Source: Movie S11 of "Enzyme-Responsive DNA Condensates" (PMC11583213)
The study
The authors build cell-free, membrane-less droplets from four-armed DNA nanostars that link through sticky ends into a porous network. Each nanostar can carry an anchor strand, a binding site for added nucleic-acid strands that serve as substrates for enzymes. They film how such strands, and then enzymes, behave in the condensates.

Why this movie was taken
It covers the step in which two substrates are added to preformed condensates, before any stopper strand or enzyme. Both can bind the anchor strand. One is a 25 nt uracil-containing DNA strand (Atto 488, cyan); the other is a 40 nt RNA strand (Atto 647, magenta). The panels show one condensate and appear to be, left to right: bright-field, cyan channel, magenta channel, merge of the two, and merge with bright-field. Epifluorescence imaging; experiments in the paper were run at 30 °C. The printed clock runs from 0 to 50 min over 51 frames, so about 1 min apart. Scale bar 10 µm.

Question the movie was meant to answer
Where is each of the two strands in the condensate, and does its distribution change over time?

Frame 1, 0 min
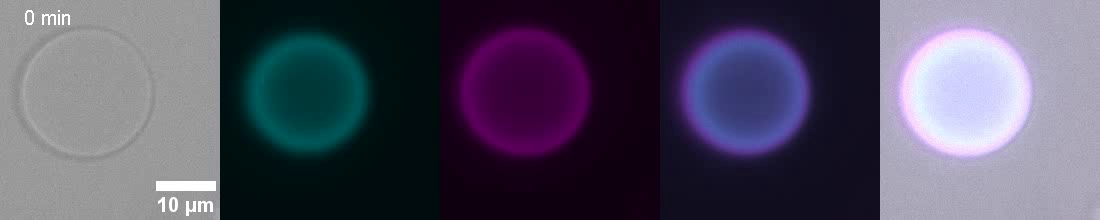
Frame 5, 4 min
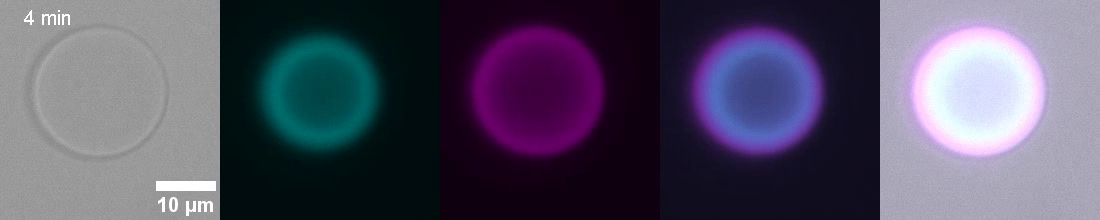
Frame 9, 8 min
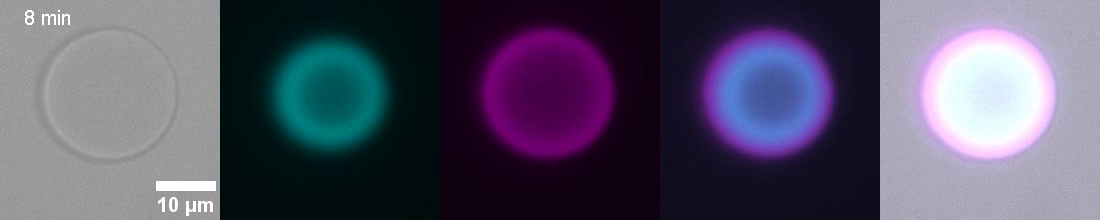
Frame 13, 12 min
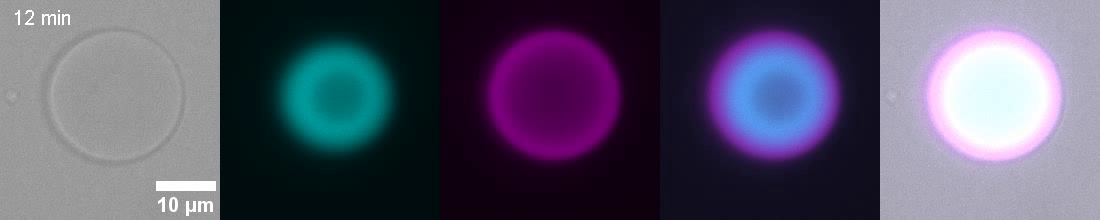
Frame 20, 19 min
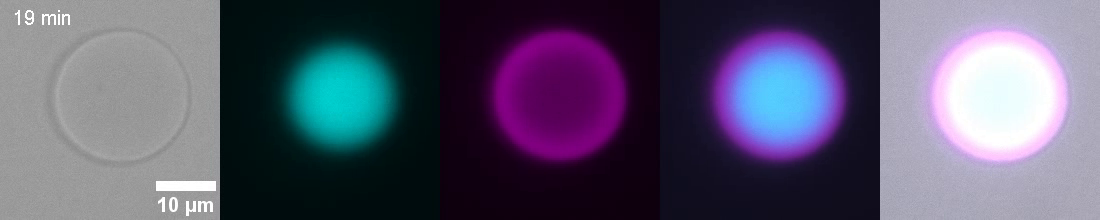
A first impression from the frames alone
One mixing step produces a travelling DNA shell: DNA is cleared from outer anchors by RNA while it advances to the centre. Seen: both strands start as largely overlapping peripheral shells. DNA's outer edge then moves inward while its inner front runs to the centre by about 19 min, and RNA stays richest at the margin. The outline barely changes, so this is a change of occupants, not shrinkage. Known: longer strands displace shorter ones from shared sites in related DNA condensates (PMC9523701). Inference: the 40 nt RNA evicts the 25 nt DNA. What deserves attention is that RNA, starting over nearly the same zone, hardly extends a visible inner front of its own while DNA moves several micrometres. Losing the competition outside appears to put DNA first in line for the free anchors inside.

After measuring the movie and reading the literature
RNA evicts DNA from rim as core fills
In one porous DNA droplet, a longer RNA strand takes over the outer binding sites while a shorter DNA strand moves inward to fill the centre, as the authors designed; whether the evicted DNA helps fill the centre faster is not settled.

What cannot be said comes first. No movie labels evicted strands separately, and none shows the 25 nt uracil DNA alone on this anchor, so the idea that eviction puts DNA first in line for the inner anchors remains untested. The nearest available comparison, a 14 nt uracil DNA alone (S7), went against a large speed-up.

What is seen, in one droplet, is clear. In 12 of 12 sectors DNA leaves the rim as RNA builds up there, and the DNA peak moves inward. After deprojection the DNA inner edge covers 7.5 µm in 18 min; the RNA inner edge moves about 0.3 µm in that time and 1.2 µm in 50 min. The outline stays constant. Together the strands fill about half the sites in the first frame and nearly all at 20 min, when DNA reaches the centre; from then on RNA gain mirrors DNA loss. Up to 20 min rim clearing is partial, 24%, and DNA rises overall.

Controls fit eviction. Rim clearing occurs in 2 of 2 multi-strand loading movies (S11, S9), in 0 of 3 single-strand movies (S1, S4, S7), and stops with stopper (S12). The paper states this sequence and shows it in Figure S11, and an earlier paper modelled it (PMC9523701).

The first reader's contrast between a moving DNA front and a near-static RNA front needs no special cause early on. RNA alone has a nearly empty core at 21 min and takes very roughly 40-70 min to fill it in 4 of 4 mapped droplets (Figure S2). RNA in S11 does lag later; the printed sequence pairs over only 29 nt, which may explain it or be a typing error.

For a speed-up by eviction, evidence is mixed. The same 25 nt RNA half-fills its core at about 50 min alone and 19 min among competitors (one droplet each), and population curves agree. But clock zero differs between movies: S11 begins half filled and S7 shows an 8 min delay. Aligned by filling, S7 takes about 20 min from half-full to core, against 18-20 min for a larger S11 droplet with two strands supplied. My model favours re-use but fits the timing badly.

Verdict: a real observation, already explained in the source paper. The one leftover idea resembles uphill overshoot in binary adsorption (PMC4518250) and I give it about 35%.

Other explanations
1. RNA's slow front is its own slow entry, not an effect of DNA ahead. Favoured for the first 20 min (about 80%). RNA alone (S1, n=1) goes 0.21->0.45 of its final total in 21 min with core 0.11, against 0.25->0.43 of sites in 20 min in S11. Figure S2: in 4 of 4 droplets RNA alone needs very roughly 40-70 min to fill the core, read by eye. In S9 the 40 nt strand reaches half its core level at about 40-44 min with competitors, no slower than alone. This meets the reader's own refutation condition for that part. Against: after 20 min S11 RNA lags (0.56 of sites at 50 min; 0.86 in S1; about 0.92 of final total at 48 min in S9); anchor, dye and size differ.
2. Supply from the bath alone sets the DNA front; evicted DNA mostly leaves (about 45%). Supported by S7 and by most of DNA's 0-20 min rise being net uptake.
3. Imperfect displacement by sequence (about 30% as a cause of the late lag). As printed in the SI, the 40 nt RNA matches anchor_2 over only 29 nt, the 25 nt DNA in full. A typing error cannot be excluded.
4. Shrinkage, bleaching, focus or display artefact (<3%): checks.

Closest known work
PMC11583213 (source, opened): same movie, same mechanism. Left over: mass balance and comparison with single-strand movies.
PMC9523701 (nearest earlier paper, opened, long passages; SI not available): 16 and 40 nt DNA strands in DNA condensates give two inward fronts by toehold displacement, with a reaction-diffusion model and stop strand. Displaced strands are said to be released 'back into solution'; fitted diffusion slightly decreases with more strands, which does not favour a speed-up. I found no statement that competition speeds the short strand.
PMC4518250 (opened, passages): binary adsorption in zeolite crystals; the faster species overshoots and moves 'uphill' inward as the slower one advances from the edge. Same class; different material and binding.
PMC12373509 (opened, passages): sharp invader front in DNA condensates, one invader, swelling. Different.
What is left as new: only the untested possibility that eviction speeds core filling.

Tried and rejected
Shrinkage, saturation and bleaching rejected. RNA held back by DNA in the first 20 min: not needed. Segmented cyan radius dropped as proof of clearing, because it also shrinks in single-strand movies. Mass balance cannot separate evicted from fresh DNA. Model with guessed parameters and fitted model: poor timing, direction only. S7, opened as the closest test of uracil DNA alone, weakened the speed-up claim. One literature search of six gave a relevant analogue.

